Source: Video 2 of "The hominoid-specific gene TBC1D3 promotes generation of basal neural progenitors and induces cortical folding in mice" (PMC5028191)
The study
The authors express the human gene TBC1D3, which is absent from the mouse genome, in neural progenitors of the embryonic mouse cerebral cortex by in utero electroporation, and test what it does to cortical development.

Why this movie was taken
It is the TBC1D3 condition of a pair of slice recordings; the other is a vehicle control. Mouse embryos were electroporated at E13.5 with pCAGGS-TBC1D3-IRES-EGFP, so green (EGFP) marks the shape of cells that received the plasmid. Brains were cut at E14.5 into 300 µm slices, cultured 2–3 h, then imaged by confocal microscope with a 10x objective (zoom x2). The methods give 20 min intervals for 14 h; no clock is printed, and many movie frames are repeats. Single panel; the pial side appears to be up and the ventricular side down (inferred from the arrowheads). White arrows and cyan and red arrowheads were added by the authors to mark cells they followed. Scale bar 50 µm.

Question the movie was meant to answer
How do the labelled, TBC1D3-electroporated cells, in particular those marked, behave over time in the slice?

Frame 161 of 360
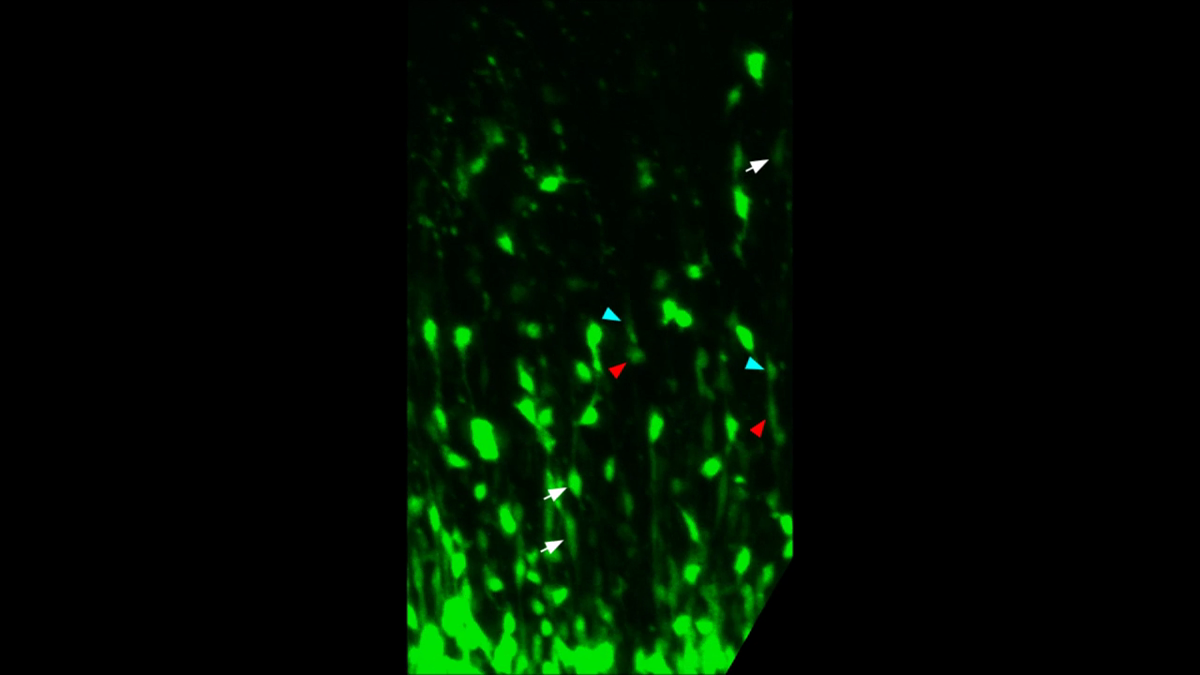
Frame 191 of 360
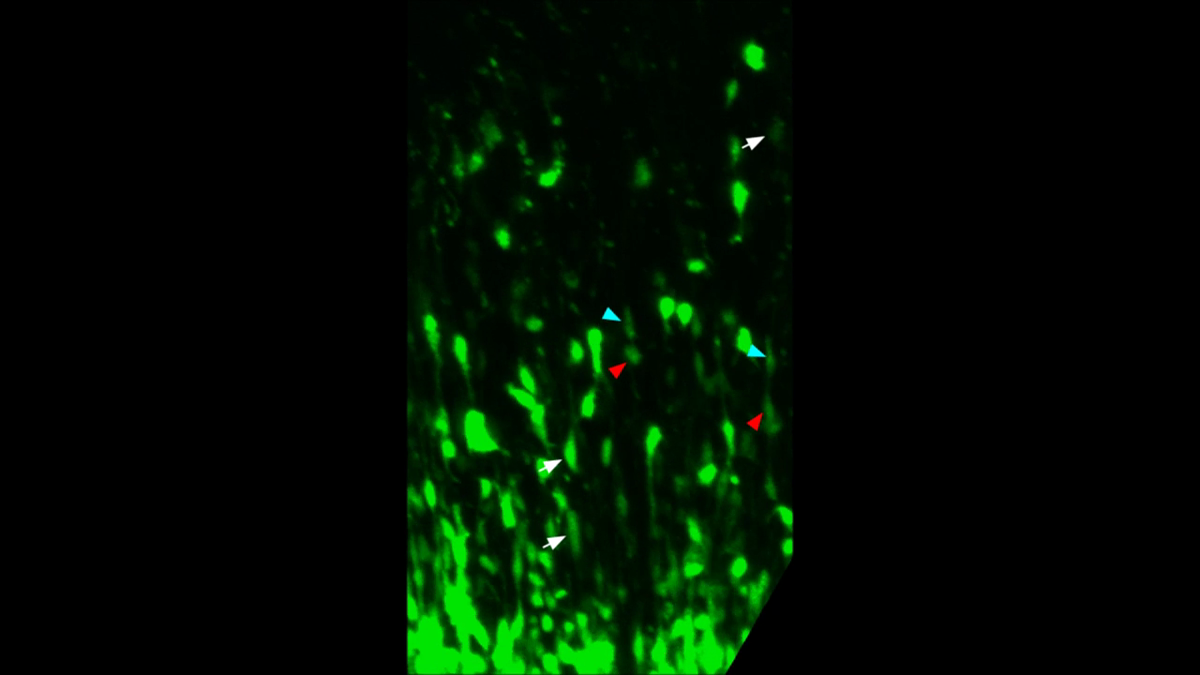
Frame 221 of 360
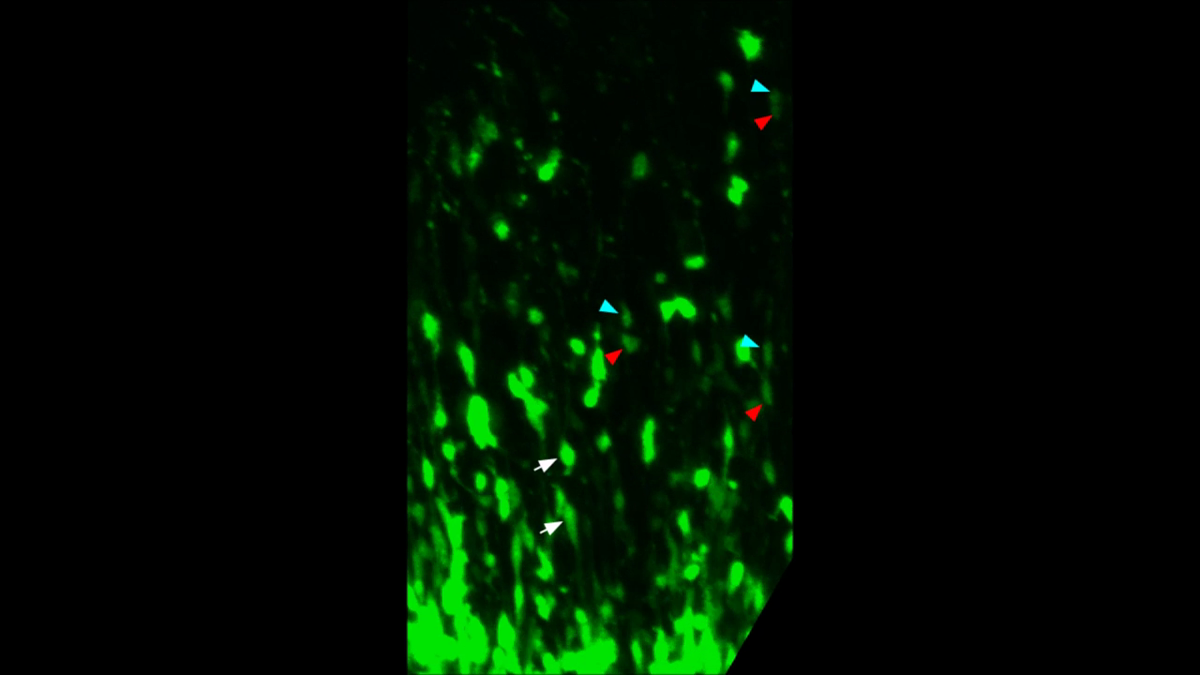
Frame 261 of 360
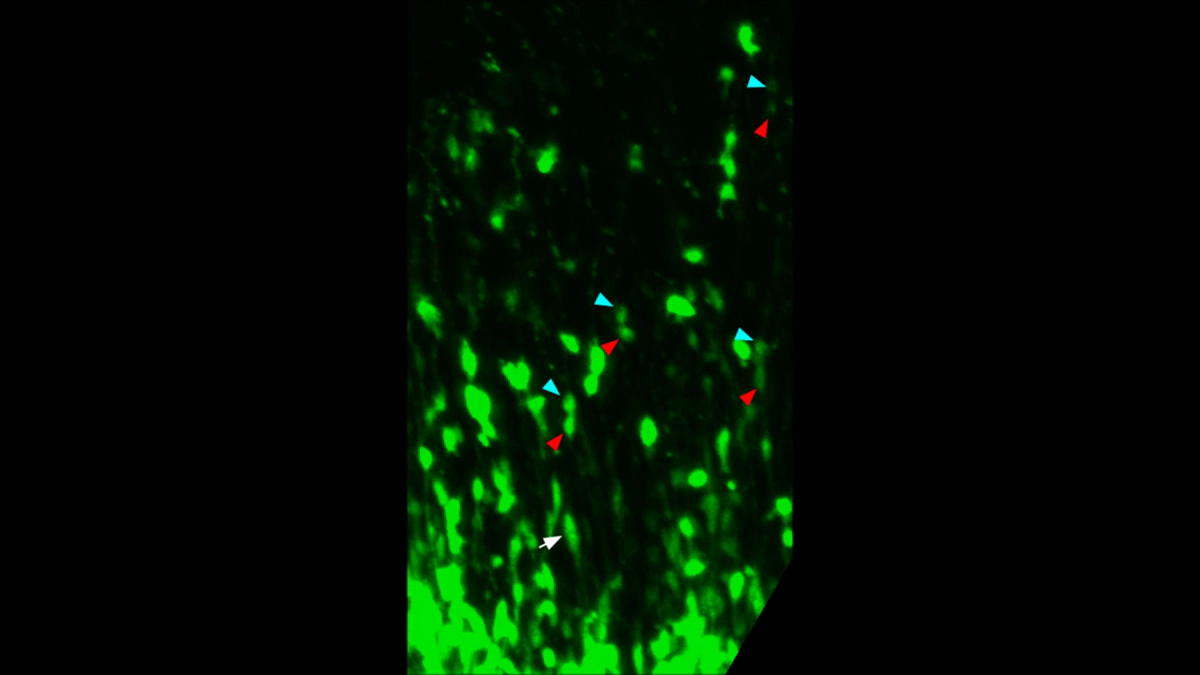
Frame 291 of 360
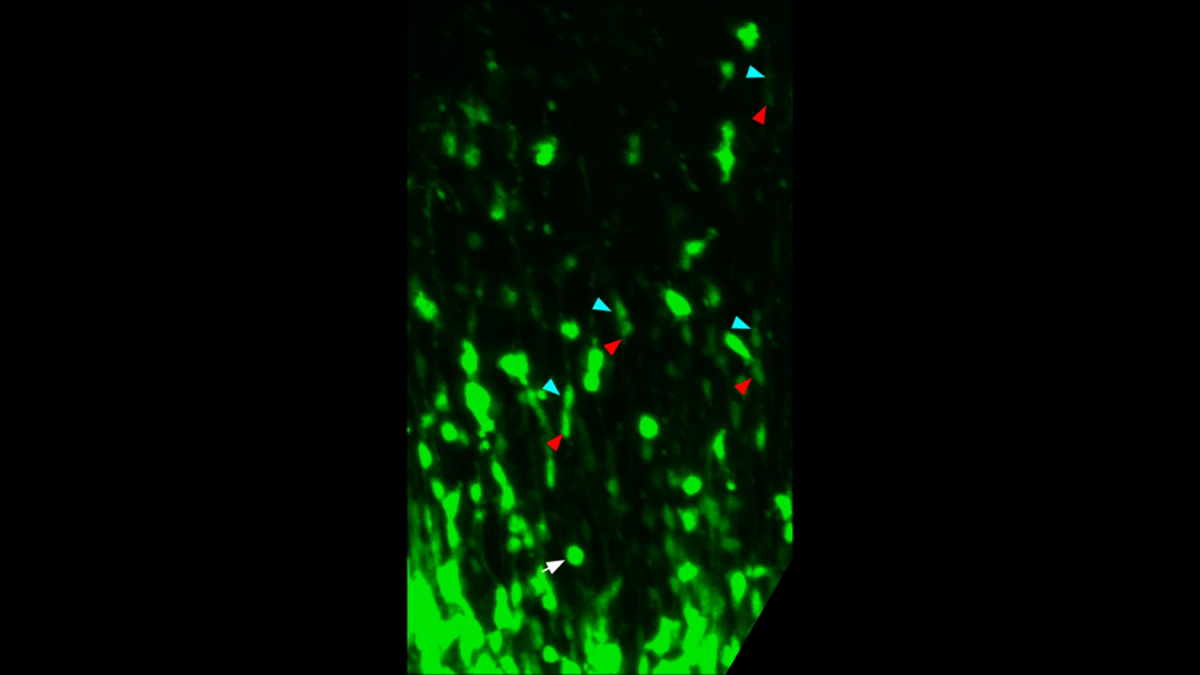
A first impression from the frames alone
The two halves of an apparently divided cell rejoin into one body. The oval cell constricts around frames 151-161 and shows two distinct round bodies at 182-202. At 212-222 a curved bridge links the bodies, by 242 they form one oval, and a single compact body persists to the end. My notes recorded the split but not this reversal. If the halves are sisters, late furrow regression would leave a binucleate cell; overlap in depth or simple re-contact gives the same outline. The central marked pair also closes into one outline, later and less clearly. TBC1D3 belongs to a family linked to Rab GTPases and membrane traffic, and membrane traffic supports abscission, so a link is conceivable but is not shown here.

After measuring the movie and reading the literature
Two neighbouring cells probably overlap; reversed division not shown
One bright shape in this mouse brain slice parts into two and closes up again, but it already had two lobes at the first frame and was never seen rounding up to divide, so two touching cells are likelier than a division that reversed.

Untested first: there is no z-stack, membrane or nuclear label, so one cell with two nuclei cannot be told from two overlapping cells. Everything below concerns one object in one slice.

The outline change is real. The movie is 36 images each held for ten frames. The object narrows at frames 156-176, is two bright bodies at frames 186-206, is bridged at frame 216 and is a single body in all of the last 12 images. The bodies remain linked at lower thresholds throughout, so separation was never complete.

Reversed division is not supported. At frames 6-56 the object is already two-lobed in five of six images, with a neck like that of the later 'furrow'; it then closes before parting and closing again. It is never seen to round up: its lowest aspect ratio is 1.89, against 1.10-1.20 in four of four clearly imaged dividing cells. Clipped pixels erase any boundary in the final body. A control pair also touches, parts and touches again, so similar outlines arise without TBC1D3.

Several measurements go against my reading. The object becomes more compact and larger before parting. Its area roughly halves at parting, as in a true division, so I withdraw the earlier argument that it does not. Two-lobed shapes occur in 14 of 64 other bright object-images, although 12 of these are at two sites where outlines merge or split. Rounding is brief enough to fall between images. I therefore lower two neighbouring cells to about 75%, put division followed by contact of two sisters at 20%, and a truly rejoined cell at about 3%.

The source paper, in the passages read and Figures 1, 2, 2-S2, 3, 3-S1 and 3-S2, does not report rejoining or binucleate cells. It shows TBC1D3 cells clustered in columns (Figure 1E), which makes contact likely. The nearest paper opened, on CIT mutants, shows real cytokinesis failure using the labels missing here.

One other cell rounds, divides, and later shares an outline with its sister and a neighbour; this is contact in outline, with clustering the simplest reading.

Conclusion: the shape change is seen; its cause is inferred; any link to TBC1D3, membrane traffic or abscission is untested. Nothing new is established.

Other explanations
1. Real division at t15-18, then two sisters touching or overlapping: about 0.20. For: points b, c, d above; rounded, similar bodies at t18-20. Against: two lobes about 4-5 h earlier; no rounding seen.
2. Furrow regression or fusion giving a binucleate cell: about 0.03. For: single outline in 12 of 12 last images, about 4 h. Against: needs rival 1 first; the outline had already closed once (t6-t14). Area 402-462 px merged against 465-503 px apart (threshold 160) does not tell fusion from overlap. No nucleus or membrane seen.
3. One lobed cell throughout: about 0.02. For: connected at thresholds 100 and 160 in all images. Against: neck radius only 1-2 px at t18-20.
4. Drift, repeated frames or splicing: negligible.

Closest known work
PMC11527453 (opened at passages) is nearest for the claimed event: CIT-mutant progenitors seen live with nuclear and cortical labels holding two nuclei in one soma after furrowing. Same: neural progenitors, failed cytokinesis. Differs: other gene, organoids, and the labels that prove it. PMC5028191 (opened): same movie; clustered column-like TBC1D3 cells fit close contact. PMC11098750 (opened at passages): live human basal radial glia; no rejoining in passages returned. PMC7142149 (abstract only): Cep55 and progenitor abscission. Left as new: nothing established.

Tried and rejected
Seam inside the merged body: unreadable, clipped. Area loss as a fusion test: not discriminating. 'Lobes do not halve': withdrawn. Rounding test: 4 of 4 clear divisions pass; the dim top-right mother reads 1.27; the right-hand mother fails (2.84, touching a bright neighbour), so 5 of 6 attempted at or below 1.3. Merge/split counts (TBC1D3 34/38 at threshold 100, control 23/21 at 80; focal merge detected at 205): include segmentation flicker and unmatched brightness, so no rate comparison. Central marked pair: lies close from about t23, often still two-lobed, no clear fusion.

